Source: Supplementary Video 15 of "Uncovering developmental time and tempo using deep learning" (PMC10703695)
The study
The authors train a neural network (a Twin Network) on image series of normally developing zebrafish embryos. It turns each image into a set of numbers and scores how alike two images are (cosine similarity φ; 1 is the maximum). They use it to stage embryos and to compare treated with untreated ones.

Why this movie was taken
It is one of a series covering different levels of BMP signalling inhibition. Left: plot of mean similarity (blue points) with s.d. (shaded) between treated and untreated groups against acquisition time in minutes; a red dashed line marks the time of the images shown. Middle: one untreated embryo (from 44), the reference. Right: one embryo treated with a small-molecule BMP inhibitor, labelled –BMP (C5), from 44; C5 is the top class of a published severity scale, C2 to C5. The images are greyscale, with no fluorescent marker described. Both embryos run from 2.0 to 26.0 h postfertilization, one image every 2 min. Scale bars 500 µm.

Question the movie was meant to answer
How do the untreated and treated embryos compare in appearance over time, and does the similarity score reflect this?

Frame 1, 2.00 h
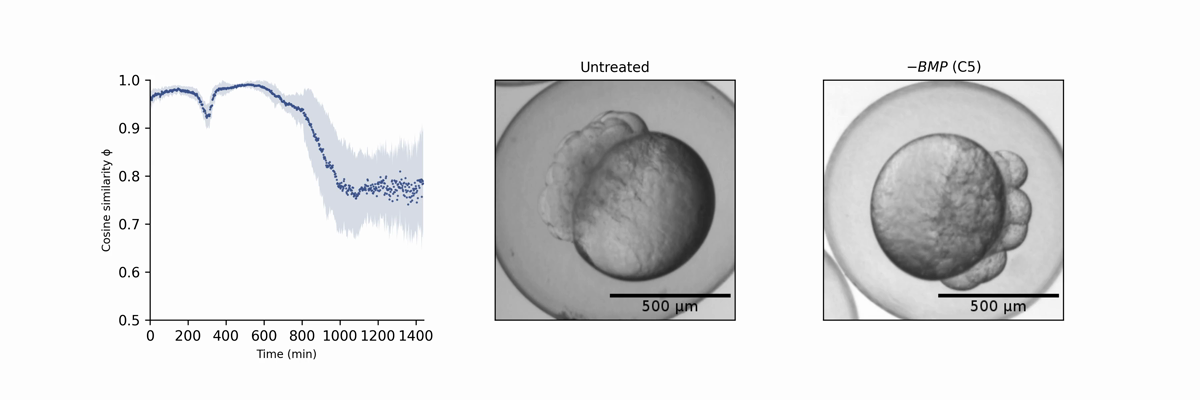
Each zebrafish embryo is a cap of dividing cells, the blastoderm, sitting on one large yolk cell inside a transparent chorion. Early cleavages are fast and nearly synchronous, run on maternal RNA and protein, and cut the cap into smaller cells without growth. In normal embryos, the zygotic genome switches on broadly at about 3 h. BMP ligands then signal through Smad1/5 most strongly on the ventral side, while dorsal organizer antagonists such as Chordin keep signalling low dorsally. This gradient assigns ventral fates, including epidermis, blood and much of the tail. Blocking it should dorsalize the embryo, and C5 is the most severe class, so the experiment asks when that loss becomes visible in body shape.

Both embryos are now cleaving, before BMP patterning has begun. The untreated blastoderm is a lobed mound of many blastomeres, whereas the treated one shows only a few large, rounded cells in profile, so it is probably one or more divisions behind. At roughly 15 minutes per cycle, a small difference in fertilization time could explain this; viewing angle also differs, and BMP loss is an unlikely cause this early. Mean similarity between the groups starts high, near 0.96, consistent with a shared early body plan.

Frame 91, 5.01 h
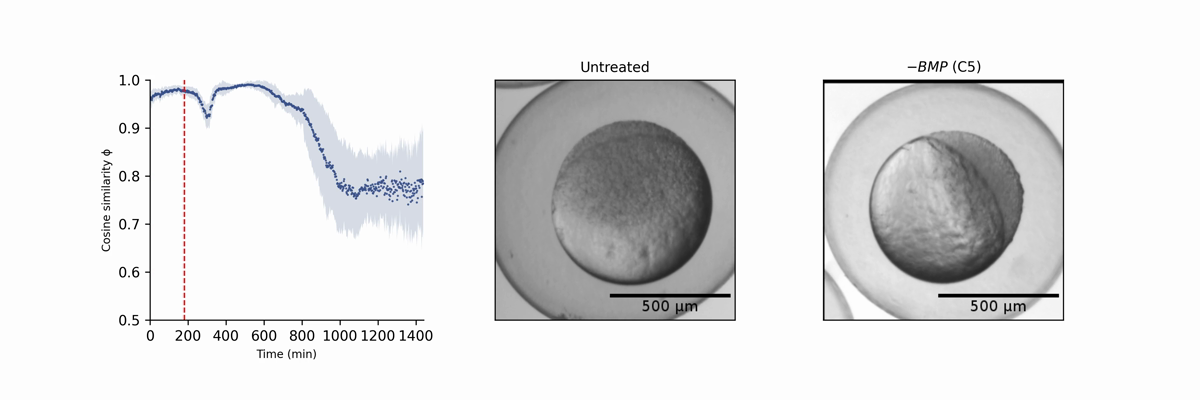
Both embryos have gone from cleaving to starting epiboly, and BMP inhibition has no clear effect on their form. Up to about 3.5 h, divisions without growth turn large blastomeres into a fine-grained blastoderm. The treated cells stay coarser at first, but both caps are fine-grained by about 4 h, which supports a small timing offset over a BMP defect.

From about 4 h each raised cap flattens into the yolk's contour, making the whole embryo nearly spherical. This fits the sphere-to-dome transition, when the yolk bulges upward and deep cells intercalate outward, thinning and spreading the blastoderm. The untreated blastoderm now appears to cover more yolk, but it is tilted toward the viewer, so unequal epiboly cannot be inferred.

In other work, zygotic BMP signalling begins in the late blastula and mainly assigns fates, while epiboly can proceed without it. Patterning may therefore already differ invisibly. Mean similarity rises slightly to about 0.98, matching this shared morphology.

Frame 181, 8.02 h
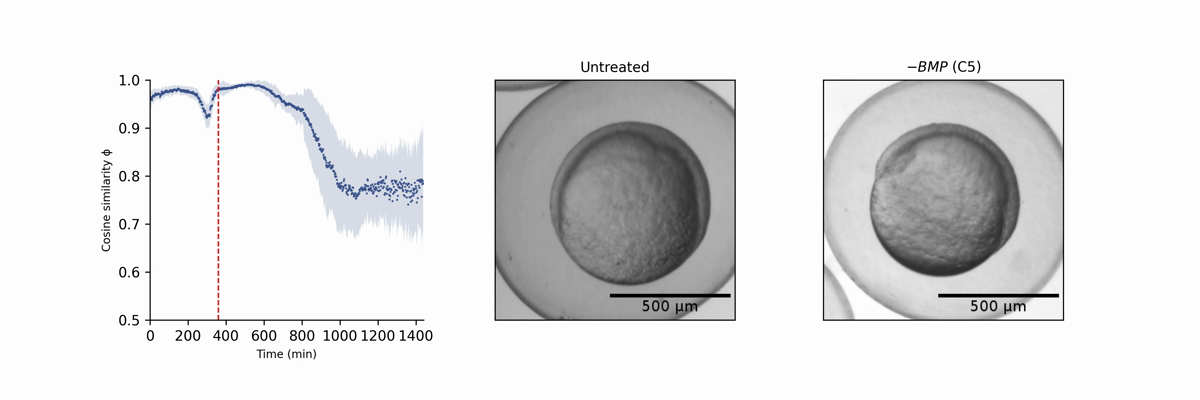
Both embryos move into gastrulation: the blastoderm thins and spreads over the yolk while its margin thickens. In the treated embryo, the deep crescent of cells becomes a thin sheet wrapping further around the yolk. In other work, deep-cell intercalation and microtubule- and actin-based pulling through the yolk syncytial layer drive this spread. That it proceeds here supports the view that epiboly does not need BMP.

The untreated embryo shows a ring-like band by about 6.5 h, probably the germ ring, where mesendoderm precursors internalize. The treated embryo shows a comparable edge only at about 7 h, with a dense patch at the advancing margin by 7.5 h. This could be germ ring or organizer thickening; without markers, dorsal identity is uncertain.

Mean similarity dips to about 0.92 near 7 h, then recovers to 0.98 by 8 h. A brief timing mismatch during rapid reshaping would explain this better than lasting dorsalization, although a transient BMP effect on the margin remains possible.

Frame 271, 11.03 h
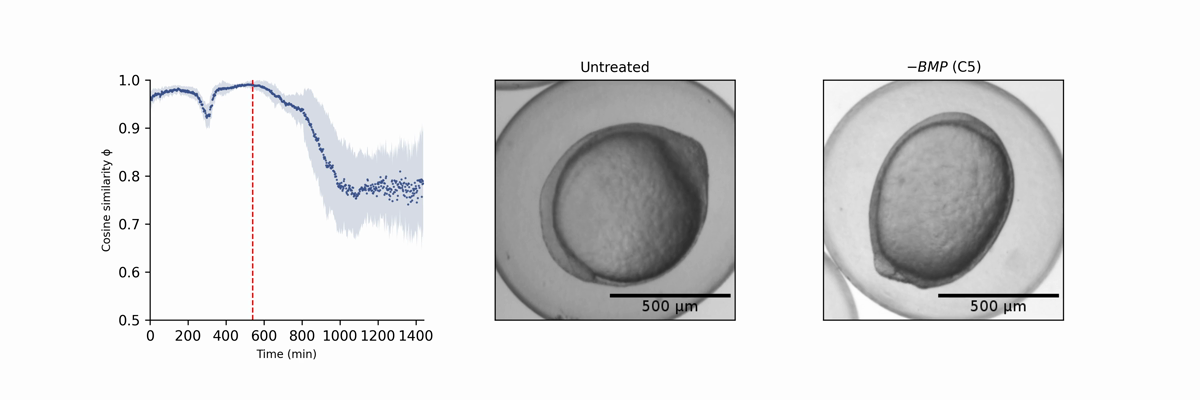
The treated embryo completes most of epiboly and its body then lengthens, giving a first possible hint of dorsalization. Its thickened blastoderm margin advances steadily from near the yolk's equator at 8 h, leaving only a small plug of yolk by about 10.5 h and nearly or fully enclosing it by 11 h. This strengthens the case that epiboly does not need BMP.

From about 10 h the treated embryo changes from round to a clear oval: its length exceeds its width by about 3% at 8 h, 8% at 10 h and 11% at 10.5 h, and more by 11 h. In other work, strongly dorsalized embryos elongate this way because low BMP lets lateral cells extend along the body axis with little convergence toward the dorsal midline. That probably contributes here, but the untreated embryo also lengthens slightly and is seen from another angle.

The untreated embryo begins to bulge at one place at about 10.5 h, just as epiboly should be closing, and the bulge is large by about 10.8 h. This is probably the tailbud. The longer thickening roughly opposite, which tapers to a thin lip, is probably the head end of the axis. Mean similarity peaks near 0.99, so the score does not yet register a group difference.

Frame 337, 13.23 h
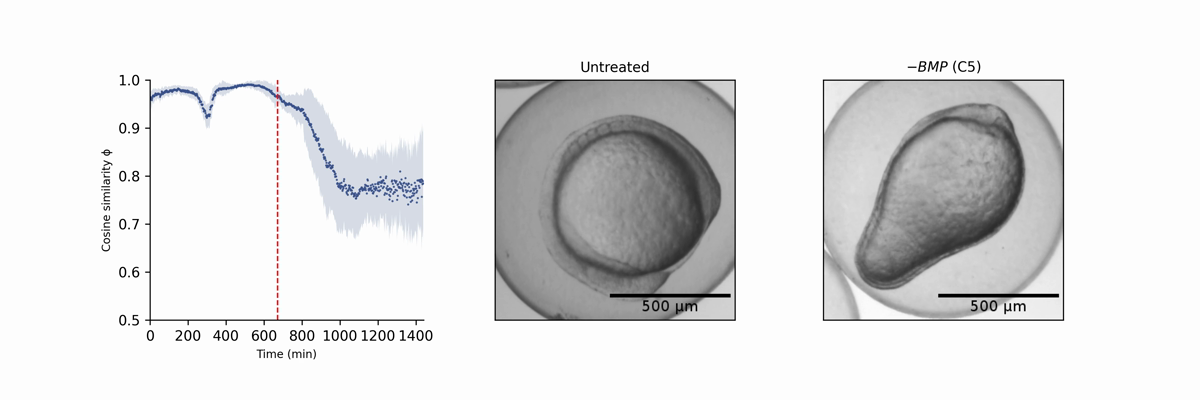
Dorsalization is now visible in body shape: the treated embryo's trunk tissue is probably squeezing its yolk, while the untreated embryo wraps a normal axis around a nearly round one. From about 11.8 h the treated embryo's flanks draw in, and by 13.2 h the oval has become a pear, narrow toward the vegetal, probably posterior, end. The small protrusion there smooths into a rounded tip, while tissue thickens at the opposite end, probably the head. In other work, low BMP expands paraxial mesoderm so that somites encircle the yolk and constrict it. Distinct somites are not clear here, so that cause is inferred.

The untreated embryo shows segmented blocks along its trunk by 13.2 h, showing that somitogenesis is under way. They lie between the two ends of the axis. The bulge, still pressed to the yolk, narrows into a blunt tip and is the tailbud; the opposite end thickens and folds forward over the yolk as the head, with a small lobe at its front that is probably the hatching gland.

Mean similarity falls only from 0.99 to about 0.97, starting near 12 h, so the score registers the divergence but still modestly.

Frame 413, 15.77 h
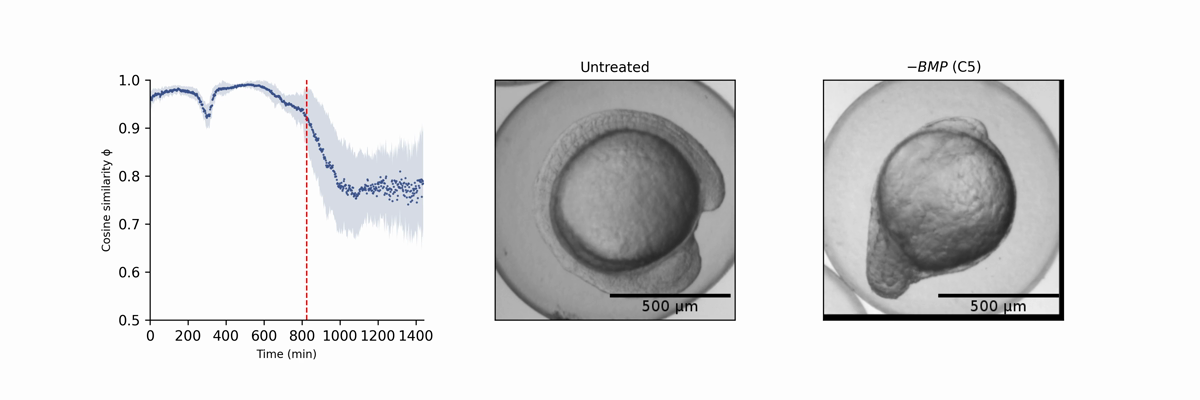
The treated embryo now separates its yolk from its posterior body: yolk withdraws from the narrow end and rounds up, leaving a stubby mass of cells. The pear shape persists until about 14.1 h, changes fastest over the next hour, and is a sphere with a stump by 15.8 h. Continued squeezing by dorsalized trunk tissue probably drives yolk toward the head. Faint block-like texture in the stump hints at crowded somites, but growth of posterior tissue or surface relaxation could also contribute. No rupture is visible. The head stays a small, raised end.

The untreated embryo adds somites toward the tailbud, which lifts off the yolk as a rounded hook. The head faces it across the gap and grows into a larger, rounded mass.

Mean similarity falls to about 0.92, turning steeper near 15.3 h. The s.d. widens too, suggesting that treated embryos diverge to differing extents.

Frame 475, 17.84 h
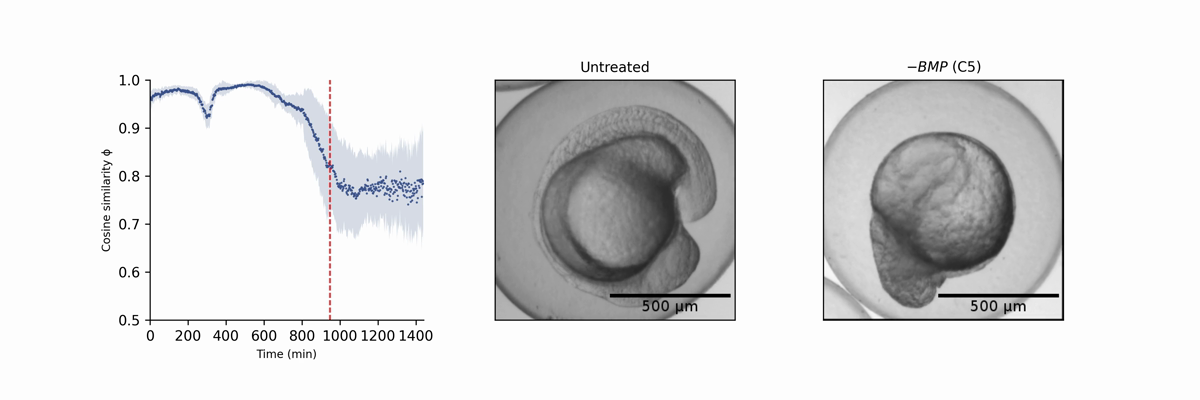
The untreated embryo is building a tail while the treated posterior body stays a short stump, so the two now differ in body plan as well as yolk shape. The untreated tailbud lengthens along a somite-bearing axis and curls toward the head. From about 17 h its round yolk is drawn out beneath the posterior trunk, probably the start of the yolk extension.

The treated stump broadens at its base, gains furrows that may be somite boundaries, and is notched against the yolk by 17.8 h. In other work, tail outgrowth needs BMP-dependent ventral tissue, which probably explains its failure to extend. The raised head tissue leaves the profile by about 17.1 h as folds sharpen across the yolk's face, so the embryo has probably rolled rather than lost its head. In other work, C5 embryos frequently burst (PMC5658070), but this yolk remains contained.

Mean similarity drops steeply to about 0.82, now tracking the divergence strongly.

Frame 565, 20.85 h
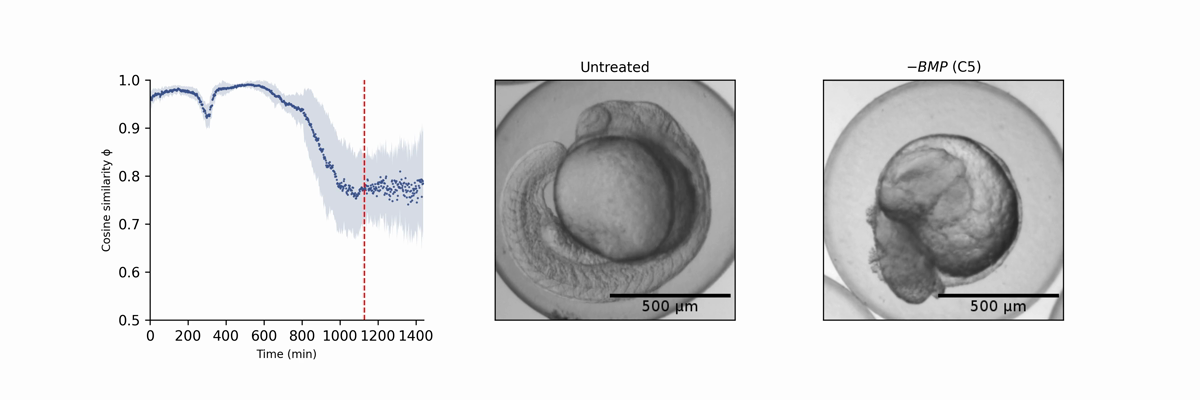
The untreated embryo is now shaping a functional tail and head, while the treated one gains no axis length and its posterior tissue is losing its smooth outline. Between 18 and 19.5 h the untreated yolk narrows beneath the posterior trunk into a distinct finger, confirming the yolk extension, and the tail frees itself beyond it. Its somites sharpen into chevrons, and from about 19.5 h the whole embryo turns inside the chorion. In other work, spontaneous muscle contractions begin around this age, so they probably drive the turn. By 20.85 h a rounded eye is visible in the head.

The treated stump stays short while its edge turns ragged, with small clumps protruding by 20.85 h. This probably reflects cell shedding or a weakened covering, since ventral epidermis needs BMP. A pale rim separates from the yolk, either lifted tissue or fluid, but the yolk remains contained.

Mean similarity drops to about 0.77 by 19 h and then levels off with wide s.d., so the score has plateaued although anatomy keeps diverging.

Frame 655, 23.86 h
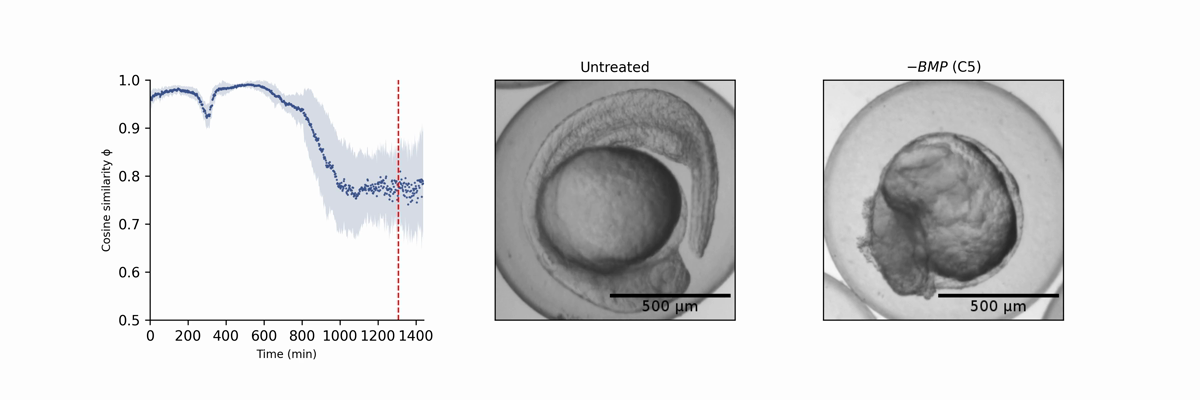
The untreated embryo now combines tail growth with movement, while the treated one stays still and its posterior tissue deteriorates. The untreated embryo lies in a different orientation at nearly every half-hour step, sometimes with its tail bent to another side, as expected if early motor circuits drive spontaneous coiling. Its tail lengthens, straightens and tapers well beyond the yolk extension, and a lens is visible inside the eye.

The treated embryo keeps the same orientation throughout. Its crowded trunk muscle may be unable to bend the body, or its tissue may be failing; the frames cannot separate these. Its stump frays further, with the edge at its most ragged by about 22.7 h, and the tissue over the yolk wrinkles more deeply, consistent with continuing cell loss or degeneration. The pale gap between the yolk and its thin covering widens, and the yolk flattens beneath it, so fluid may be collecting there or the yolk may be pulling away. The yolk still has not burst.

Mean similarity stays near 0.77 to 0.78. Its point-to-point scatter probably reflects untreated embryos turning, so the score registers the difference but not this further divergence.

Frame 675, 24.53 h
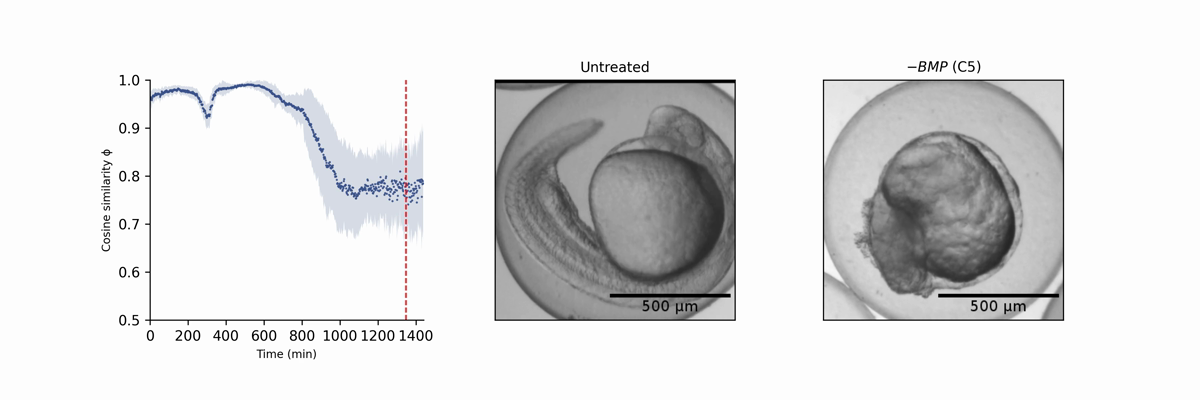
The untreated embryo is moving in bouts, as expected of early spinal circuits driving trunk muscle, while the treated embryo still makes no visible body movement. Until about 24.2 h the untreated embryo keeps roughly one orientation and mainly its tail sways. By 24.26 h the body has turned by roughly 50 degrees and the tail is bent toward the head; at about 24.3 h the tail is folded sharply out of its usual plane and the body is back near its earlier pose. By 24.43 h and again by 24.53 h the whole body has turned further. In other work, contractions at this age last about a second, so images minutes apart catch only isolated postures. A clear space between head and yolk, bounded by a thin membrane, is probably the forming pericardial cavity; a heartbeat cannot be judged here.

The treated stump stays short and its loose clumps remain attached along the edge without clearly increasing, while its yolk remains contained. Mean similarity stays near 0.77, with scatter that fits the untreated embryos' changing postures.

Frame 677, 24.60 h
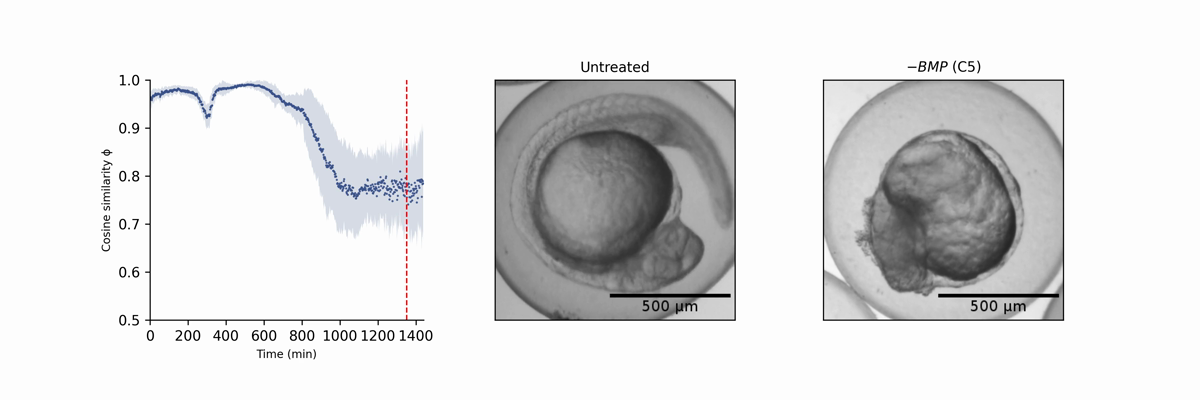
The untreated embryo turns through roughly a quarter-turn or slightly more inside its chorion within a single 2-minute interval, then keeps much the same posture from 24.56 to 24.60 h. This brief turn followed by a pause fits spontaneous trunk contractions rather than slow growth or drift. A strong bend pushing against the chorion is the likely cause, although the contraction itself falls between images. The head-to-tail curve still runs in the same direction, so the embryo has mainly rotated in the viewing plane, with some roll that brings the trunk's segmented muscle blocks into profile. The tail now arcs over the yolk toward the head.

The thin-walled space between head and yolk remains visible after the turn, supporting a real pericardial cavity; strands inside it might be the heart tube, but beating cannot be seen.

The treated embryo shows no visible change, so its lack of movement continues, whatever the cause. Mean similarity stays near 0.77: it averages many embryos, so one embryo's turn need not show in it.

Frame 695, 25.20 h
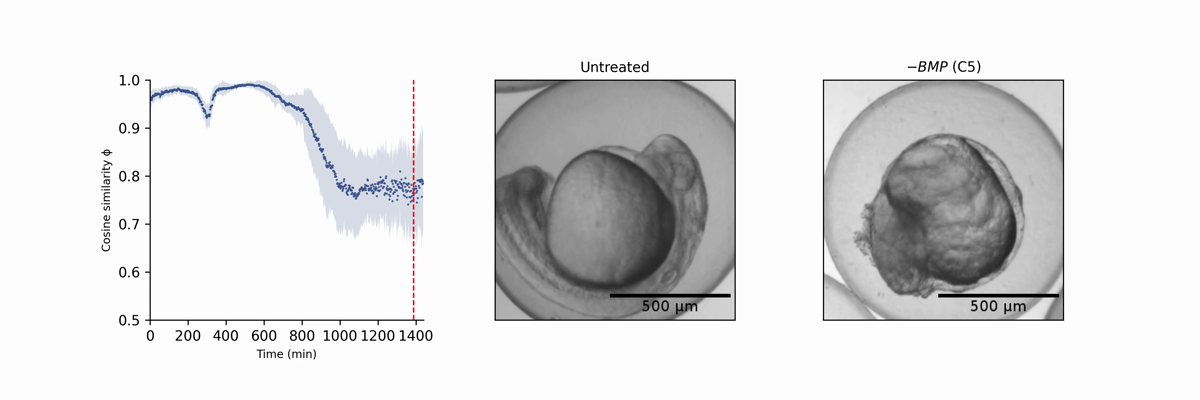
The untreated embryo has entered a more active phase of movement, probably driven by repeated trunk and tail contractions. It holds nearly the same pose until 24.70 h, then shows a new orientation at each 6-minute step. The head-to-tail curve keeps the same direction in the clearer side views, so the embryo mostly turns like a wheel, with some tilting. The tail reaches across the yolk at 25.10 h and is bent back beside it at 25.20 h. In other work, spinal circuits generate such spontaneous coiling without touch or input from the brain.

The changing views also show an oval vesicle behind the eye, best seen at 24.90 and 25.10 h. It is probably the developing ear, with small dark spots inside that fit otoliths.

The treated embryo keeps its orientation and stump length, with only slight changes at its frayed edge, so loss of movement persists. Mean similarity stays near 0.77, showing no new shift between groups despite this embryo's rapid pose changes.

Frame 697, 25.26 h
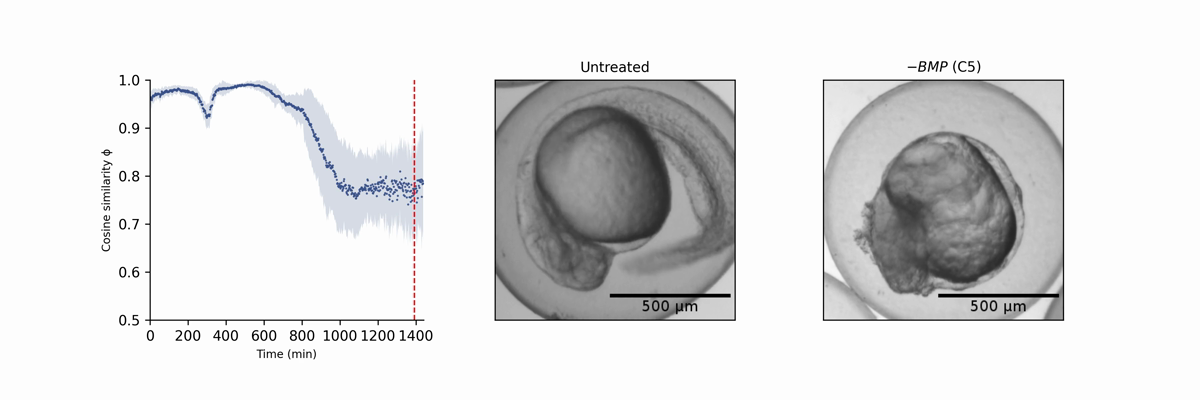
The untreated embryo makes its largest turn of this active phase, roughly a half-turn within one 2-minute interval, and then holds almost the same pose from 25.23 to 25.26 h. This is another brief burst of movement followed by rest, so one strong trunk bend, or several in quick succession, probably pushed the body around against the chorion. The head now lies where the trunk had been, but the head-to-tail curve keeps its direction, so the embryo turned mainly in the viewing plane.

The turn brings the posterior body into side view: the yolk extension runs beneath the trunk to a blunt end, and the tail beyond it folds back toward the head. The tail tip stays blurred in both images after the turn, so it is probably held out of focus rather than still moving.

The treated embryo shows no movement or new change, and mean similarity stays near 0.77.

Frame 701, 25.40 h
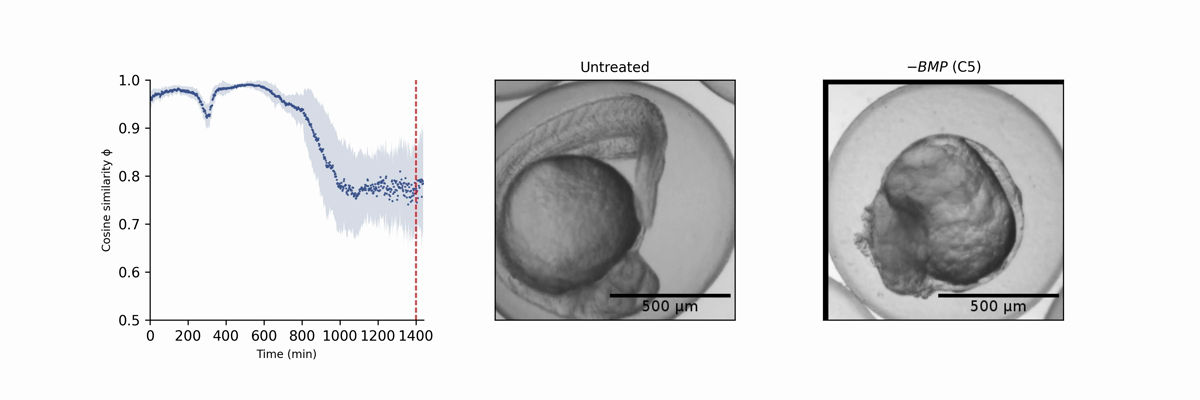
The untreated embryo first repositions its tail and then turns its whole body, another sequence expected from spontaneous contractions of trunk and tail muscle. Between 25.26 and 25.33 h, the head and yolk barely turn, but the tail swings from pointing toward the head into a tight, blurred curl beside the yolk, so the tail can bend with little rotation of the body. By 25.36 h the body has turned by roughly a sixth of a circle, keeping its head-to-tail direction, and it holds that pose through 25.40 h.

The tail is now folded sharply near the end of the yolk extension, with its tip close to the space between yolk and head. This fold persists across two images, so it is unlikely to be one contraction of about a second; repeated bends, or a resting bend held in place by the chorion, would both fit. Chevron-shaped muscle blocks are clear along the trunk.

The treated embryo shows no body movement or new tissue loss, and mean similarity stays near 0.77.

